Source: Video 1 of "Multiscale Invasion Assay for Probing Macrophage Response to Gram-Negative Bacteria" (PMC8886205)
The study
The authors label the cell-wall peptidoglycan of bacteria with click chemistry and put the bacteria together with human macrophages, in flat (2D) culture and in 3D hydrogels.

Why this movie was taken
It is live imaging in 2D culture. THP-1 human monocytes were differentiated into macrophages with PMA for 3 days in chamber slides, stained with Cell Mask Orange, and given E. coli ΔMurQ-KU whose wall carries an azide sugar (AzNAM) coupled to a DBCO dye by copper-free click chemistry (SPAAC). Yellow is most likely the Cell Mask Orange macrophage stain and red the bacteria; the colours are not stated for this file. Single panel, 3D rendering of spinning disk confocal volumes (63x oil). The printed clock runs from 0 to about 19 min over 20 frames, about 1 min apart. Scale bar 20 µm.

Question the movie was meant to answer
How do the labelled bacteria and the living macrophages behave towards each other over time?

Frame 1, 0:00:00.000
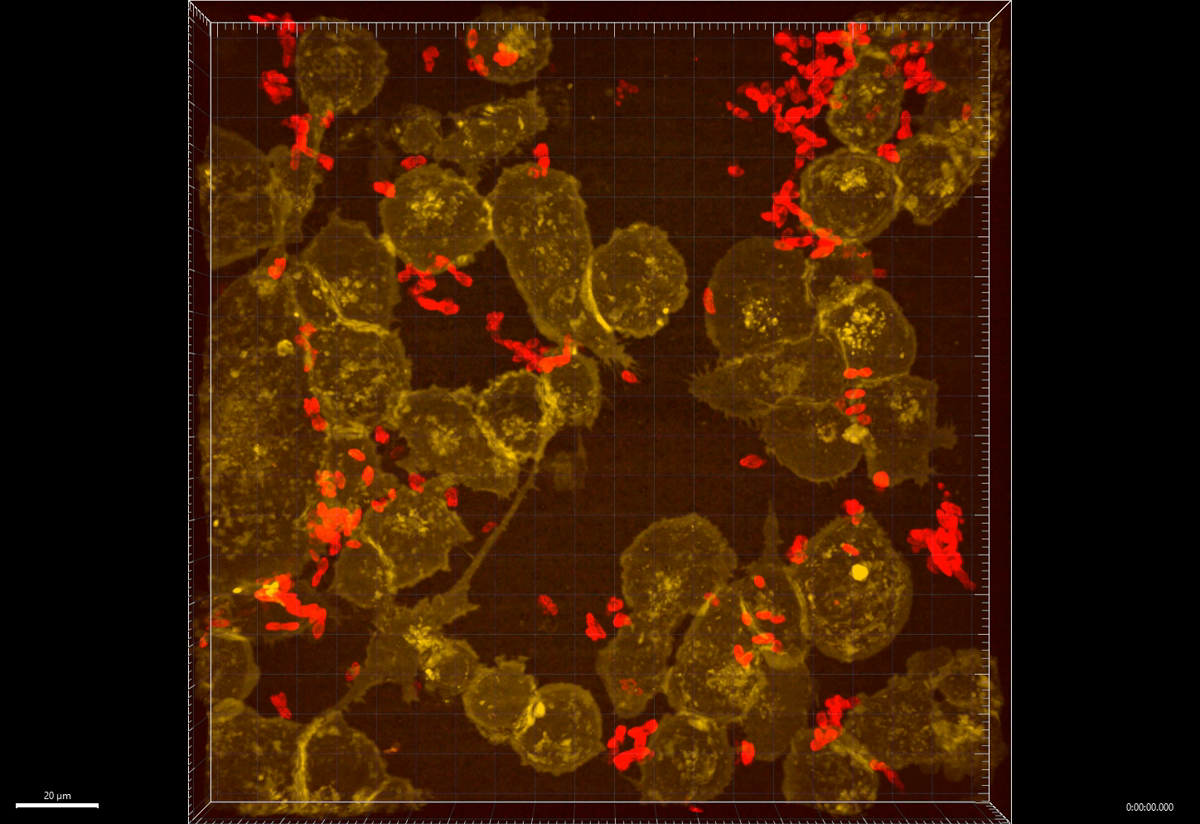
These are THP-1 macrophages, driven by PMA from suspended monocytes into adherent phagocytes, sharing a chamber with E. coli. Macrophages normally bind bacteria through surface receptors, push actin-driven membrane around them and close it into a phagosome, which then fuses with lysosomes whose enzymes attack the wall. Cell Mask (assigned from the methods) marks macrophage membrane. The click dye marks bacterial peptidoglycan, because the KU strain can build AzNAM into its wall; many rods accordingly show bright rims and dimmer centres. The experiment asks whether macrophages find, capture and internalise these bacteria over about 19 minutes.

The macrophages are well spread, with ruffled or spiky margins, and Cell Mask is strong where neighbours press together. Clustered puncta inside many cells are probably endosomes and lysosomes, already loaded with stained membrane. One cell sends a long, thin process across open substrate, perhaps a protrusion or a trailing tether.

Contact has already begun: bacteria, singly and in clumps, lie against macrophage edges and in the clefts between cells, while others remain free on the substrate. Several rods overlap cell bodies, but this top-down rendering cannot separate bacteria sitting on the surface from those inside. Most retain a rod shape, so extensive digestion is not evident.

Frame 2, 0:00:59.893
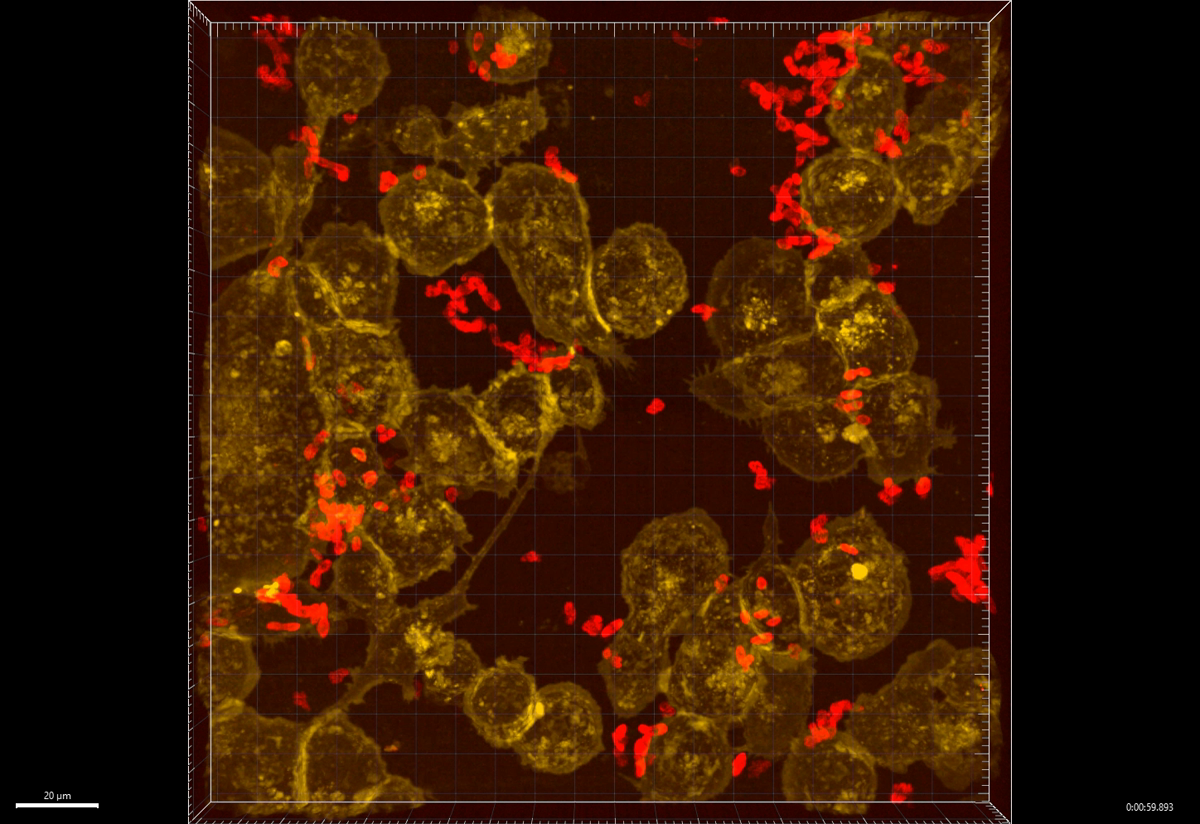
The bacteria now separate into two populations by mobility. Rods in the seam of the right-hand macrophage group keep almost the same spacing and orientation, as do most of those overlying the crowded lower cluster, so something is holding them. Receptor binding, wedging between neighbouring membranes or completed uptake could each do this, and a static position alone does not prove internalisation.

Bacteria on open substrate move instead. One clump leaves a rounded macrophage's margin and rearranges several micrometres away, close to the end of the bacterial chain in the gap, and the large aggregate near the field's edge shifts and changes shape. Early contact is therefore at least partly reversible. Drift in the medium, Brownian motion or flagellar activity could drive this; at one-minute spacing, single free cells cannot be followed reliably. A dim group overlying one lower-cluster macrophage has also disappeared, so it was probably only resting on or above it.

The macrophages barely change outline, and no phagocytic cup is evident.

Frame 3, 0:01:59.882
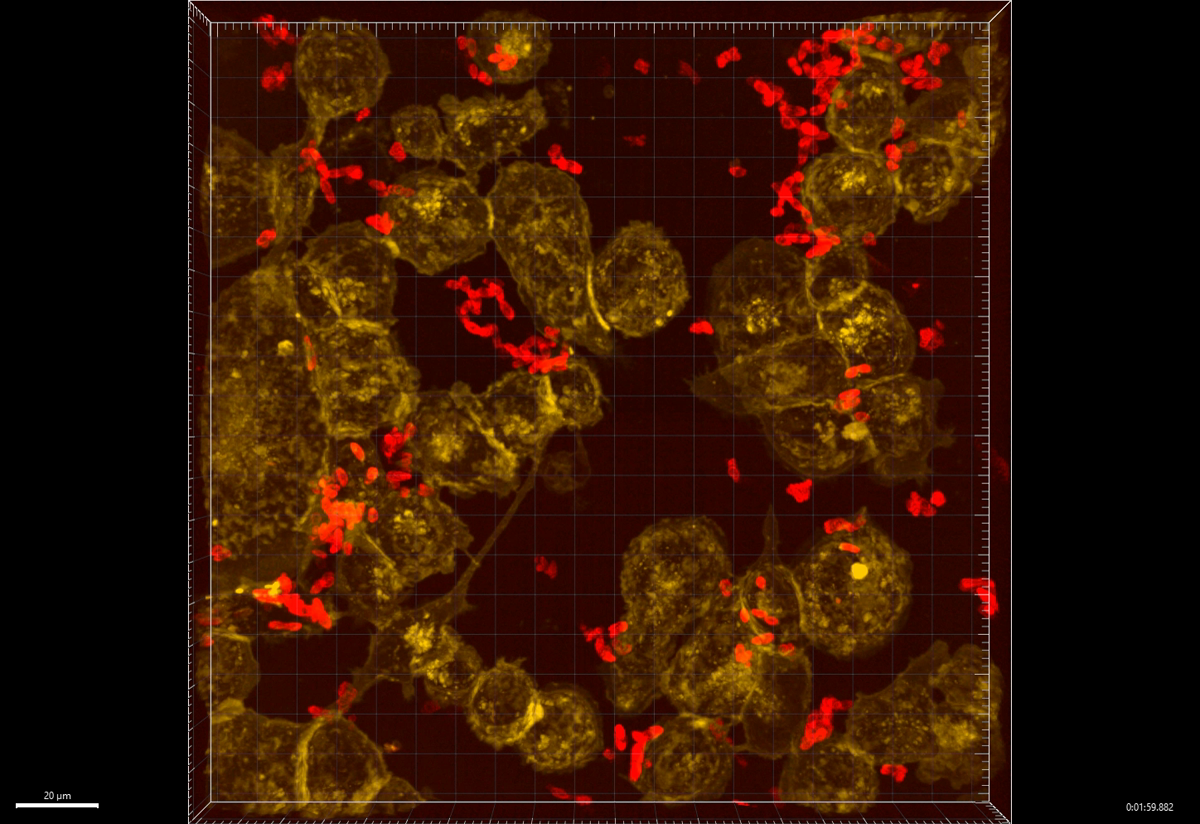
Attachment is taking intermediate forms: some bacteria are held at one point while the rest still swing. On the round macrophage at the right of the lower cluster, the clump on its upper margin turns to lie along the cell edge, while a single rod overlying the same cell barely moves. The chain in the gap beside the elongated macrophage keeps its base at the cell junction as its free loop shifts. Probably a few bacteria touch membrane and anchor their neighbours, which stick to each other.

Bacteria that were scattered beside the left of the lower cluster now sit as a clump against and partly over a macrophage margin. The macrophage did not visibly reach for them, so drift or swimming probably brought them there. The large aggregate at the field's edge has largely left, so it was not held.

Rods in the cell seams stay nearly fixed and rod-shaped. The macrophages change only in surface folds and fine margins, with no clear engulfment.

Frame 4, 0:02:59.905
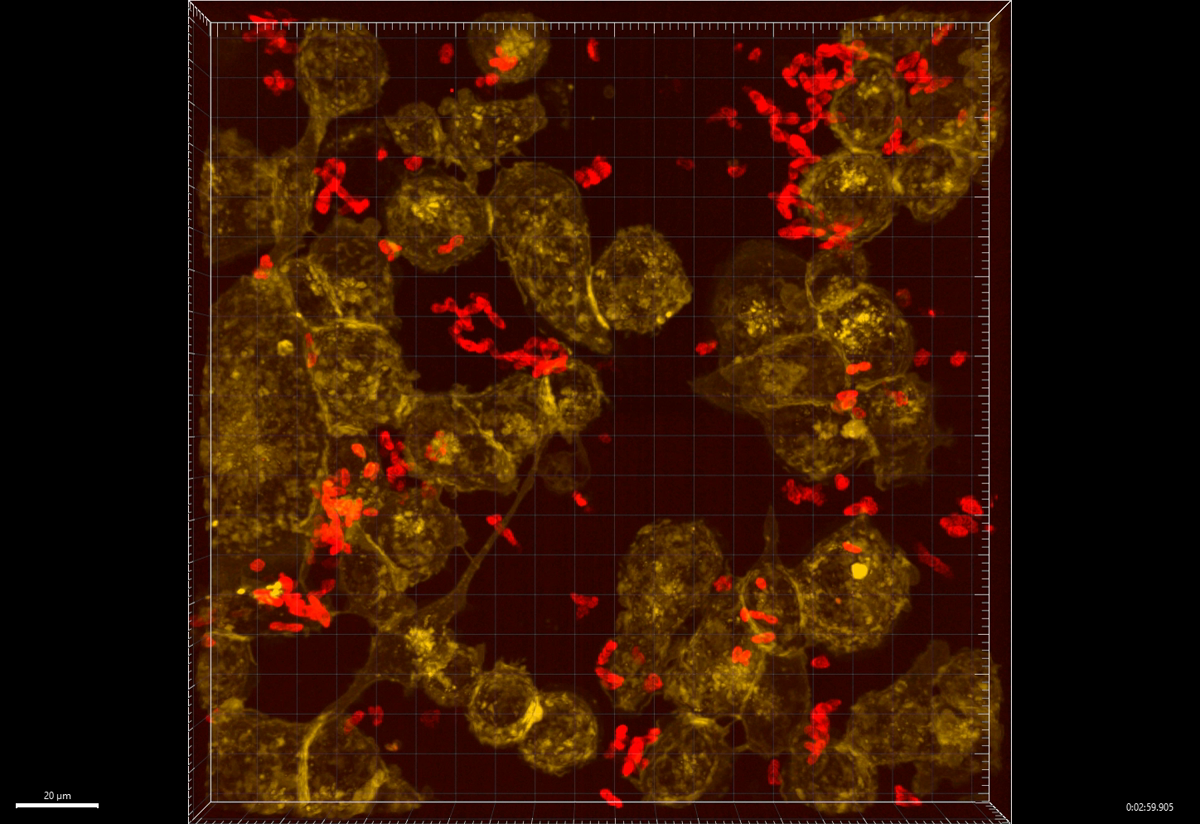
Bacteria keep testing macrophage surfaces, and contact is lost as well as gained. The clump lying along the upper margin of the round macrophage in the lower cluster is no longer there, with loose bacteria now just beyond the edge, while the single rod over the same cell stays put. That clump was therefore held only weakly, whereas the rod is firmly bound or perhaps internalised.

At the left of the lower cluster, bacteria from the recently arrived clump now spread along the macrophage margin, with one overlying it. Bacteria also newly overlie a macrophage in the right-hand group and another below the chain in the gap. Arrival within a minute suggests landing from the medium rather than uptake.

The gap chain keeps its junctional base while its loop shifts again, strengthening the tether idea. The macrophages' long processes keep the connections they had from the start, so no cell is visibly reaching out for bacteria. A rounded membrane outline appears in one flat macrophage of the right-hand group, possibly a fold or vacuole, with no bacterium in it.

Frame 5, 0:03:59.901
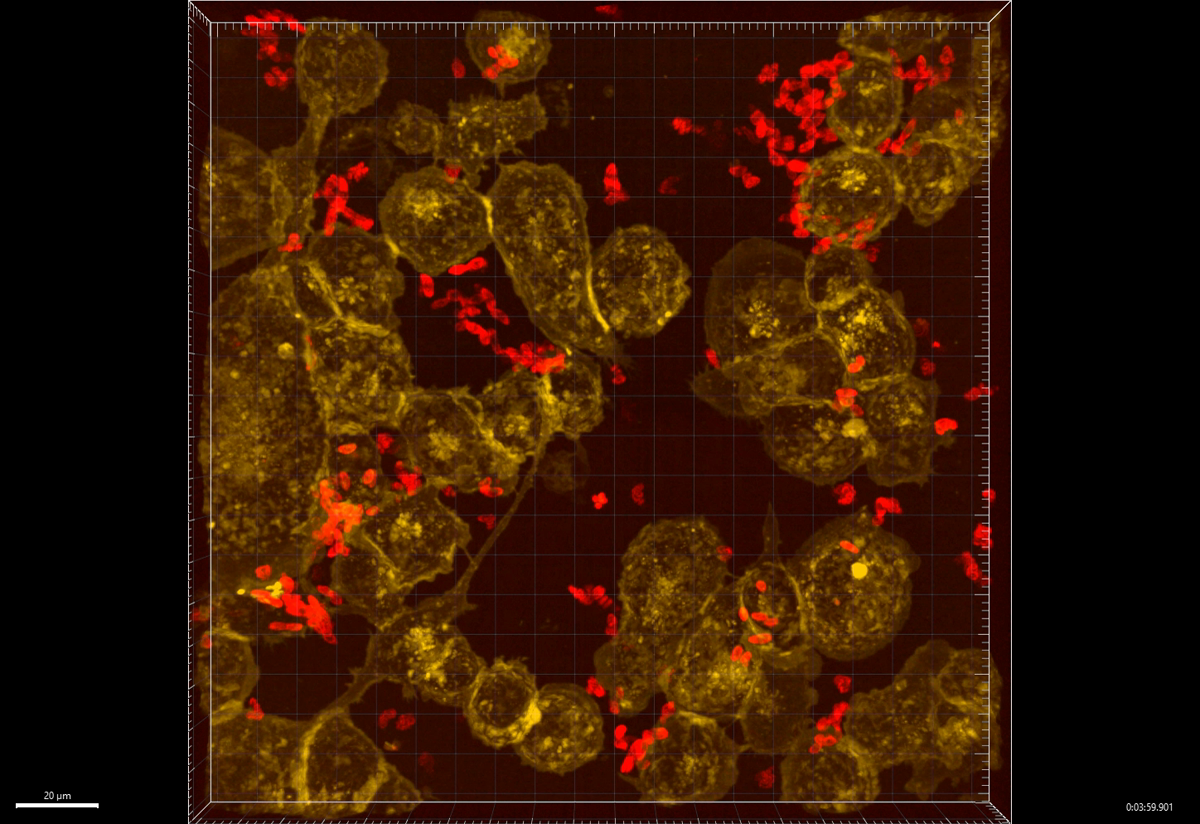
Time is sorting firm attachment from casual contact. Bacteria that appeared only a minute ago over a macrophage in the right-hand group and over the one below the gap chain are no longer seen there. The rod overlying the round macrophage above the gap has also gone, and a similar rod now lies just outside that cell's lower margin, perhaps the same one displaced. These bacteria were probably resting on the cells, not internalised.

By contrast, rods over the lower cluster keep nearly the same arrangement, including the single rod on its round macrophage. In the right-hand group's seam the lower rods also stay, but the uppermost end-to-end pair starts to bend toward the interior of one macrophage, shifting by about 1 µm. The gap chain's base holds while its loop opens, again consistent with a tether. Beside the upper-right macrophages, bacteria thin out along the round cell's lower-left edge while more lie along its underside, so that lining is shifting rather than growing.

Several macrophages show broader thin margins at once, and the substrate background brightens with them, so the basal plane is probably just better captured; lamellar spreading is less likely. No cup closes visibly.

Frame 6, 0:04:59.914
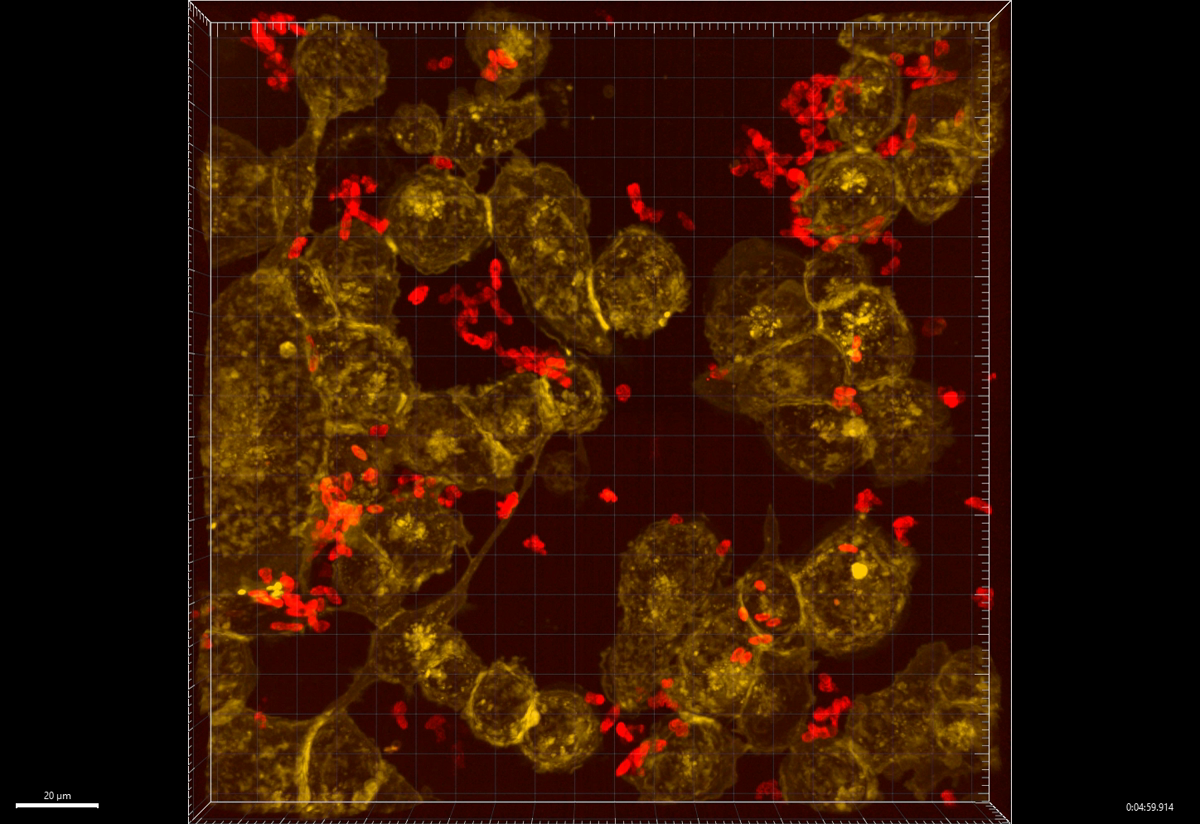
One pair of rods now moves into a macrophage's interior as seen from above, the clearest sign of possible uptake so far. In the right-hand group, the end-to-end pair at the seam swings round and shifts nearly 4 µm in a minute, to the near side of that cell's central cluster of Cell Mask puncta, which are probably endosomes and lysosomes. The pair moves as a unit while the rods just below it stay in the seam. In other macrophages, phagosomes travel toward the nucleus at about 2 µm per minute, partly on dynein motors (PMC5719076), so transport inside a phagosome is plausible. Rods gripped by surface membrane flowing inward would look alike in this top-down view, and no cup was seen.

Elsewhere contacts exchange without net gain. Beside the upper-right macrophages, bacteria thin out along the left side while more lie along the round cell's underside. The gap chain's base stays at the junction and now reaches slightly farther over the small macrophage. A clump also lies on the long, thin macrophage process, which may act as a passive trap. Rods over the lower cluster barely move.

The thin margins noted a minute ago narrow as the background falls, favouring a focus or display change over spreading.

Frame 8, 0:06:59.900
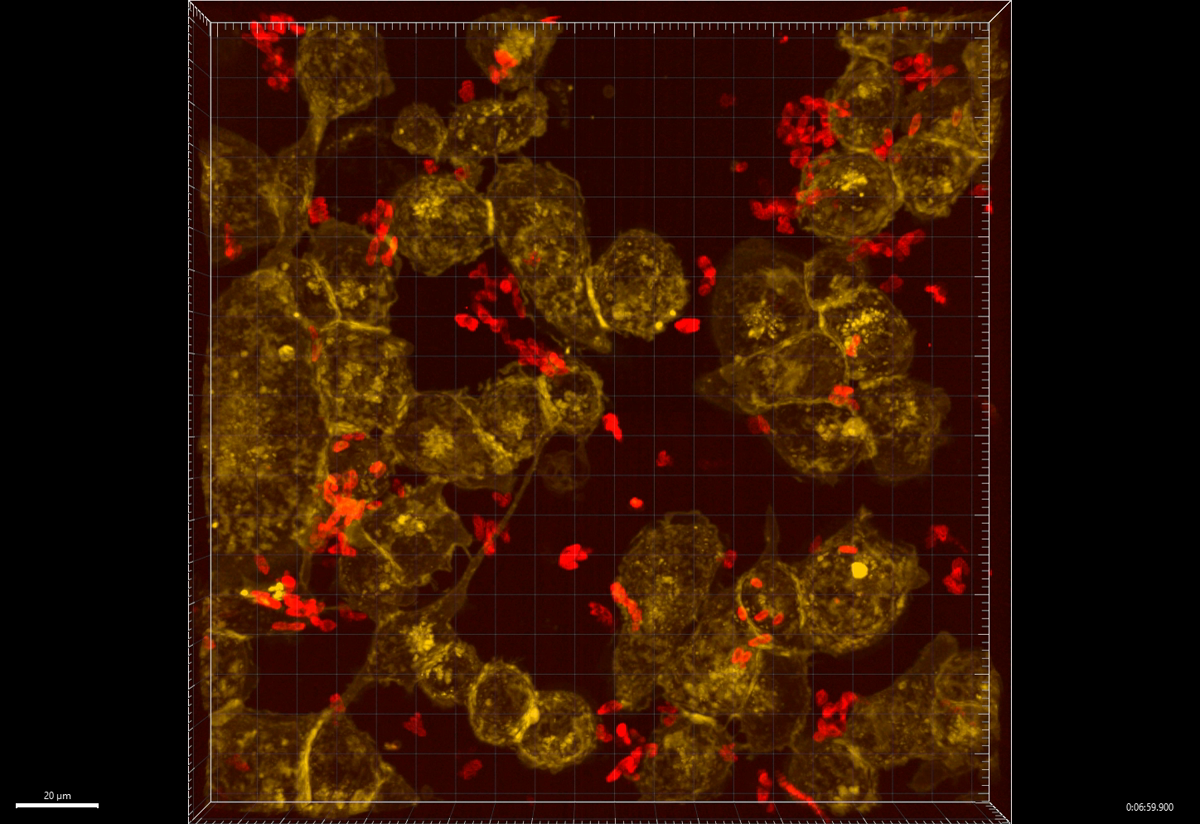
The rod pair that moved inward stays there, while most margin contacts elsewhere keep exchanging. In the right-hand group the pair shifts by no more than about 2 µm a minute and lies against the central Cell Mask puncta, some of which press onto it, and its rims now show hollow centres. That suits a phagosome meeting endosomes or lysosomes, but overlap in projection could look the same.

Bacteria on the round upper-right macrophage continue to shift round it: the lining along its lower-left edge breaks up, and a clump gathers just below the cell. A group overlying the round macrophage beside the elongated cell is there for one frame and then gone. The clump on the long, thin process left within a minute and different bacteria lie there a minute later, so the process does not hold what lands on it for long.

A long bacterial filament, either undivided cells or an end-to-end chain, appears beside the lower cluster for one frame. Shorter rods then lie over that margin, and a filament is near the bottom macrophages, perhaps the same one carried there.

Rods over the small round macrophage and the single rod on its neighbour have held for seven minutes, making firm binding or uptake more likely. The gap chain's base also holds while its loop compacts.

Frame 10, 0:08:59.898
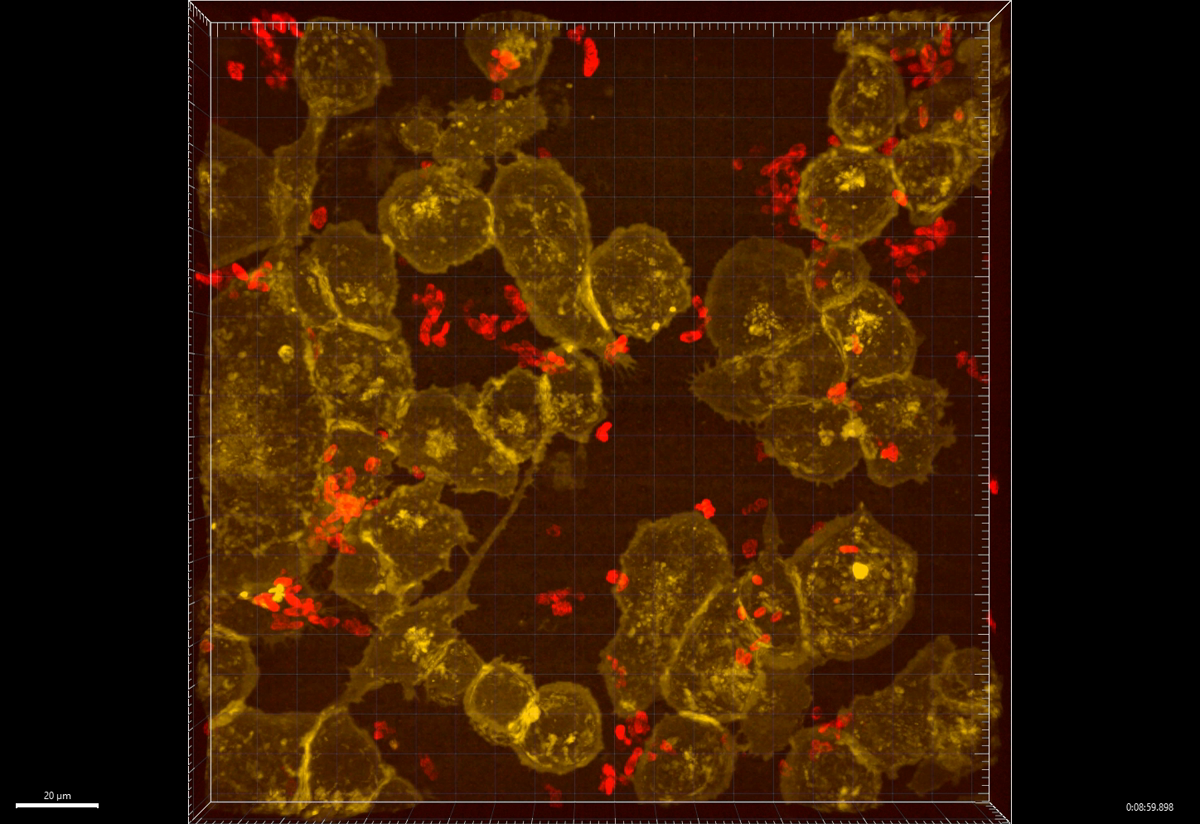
Durable holding stays confined to a few sites while the rest of the bacteria keep exchanging. The rods over the small round lower-cluster macrophage and the single rod on its neighbour have now held for about nine minutes, which suits firm adhesion or uptake. In the right-hand group the inward-moved pair remains among the central puncta and begins to dim, and the seam rods below it bunch toward the corner of the tapered macrophage.

The gap chain breaks: its loop separates into pieces while its base stays at the junction, so the bacterium-to-bacterium links are weaker than the anchor. Bacteria lying against a left-hand macrophage move off into the gap, and the large aggregate beside the upper-right macrophages smears out, then shrinks and shifts down along the round cell's edge. Another group reaches the junction beside the very large macrophage and is still there a minute later.

A rod appears over the elongated macrophage's lower tip, and a minute later a small clump lies there among fine spikes. Filopodia could be holding it, but retraction fibres look similar, and no cup is seen. Broad margins and short spikes emerge on many macrophages at once as the background rises, so a focus or display change probably exposes them, rather than a coordinated response to bacteria.

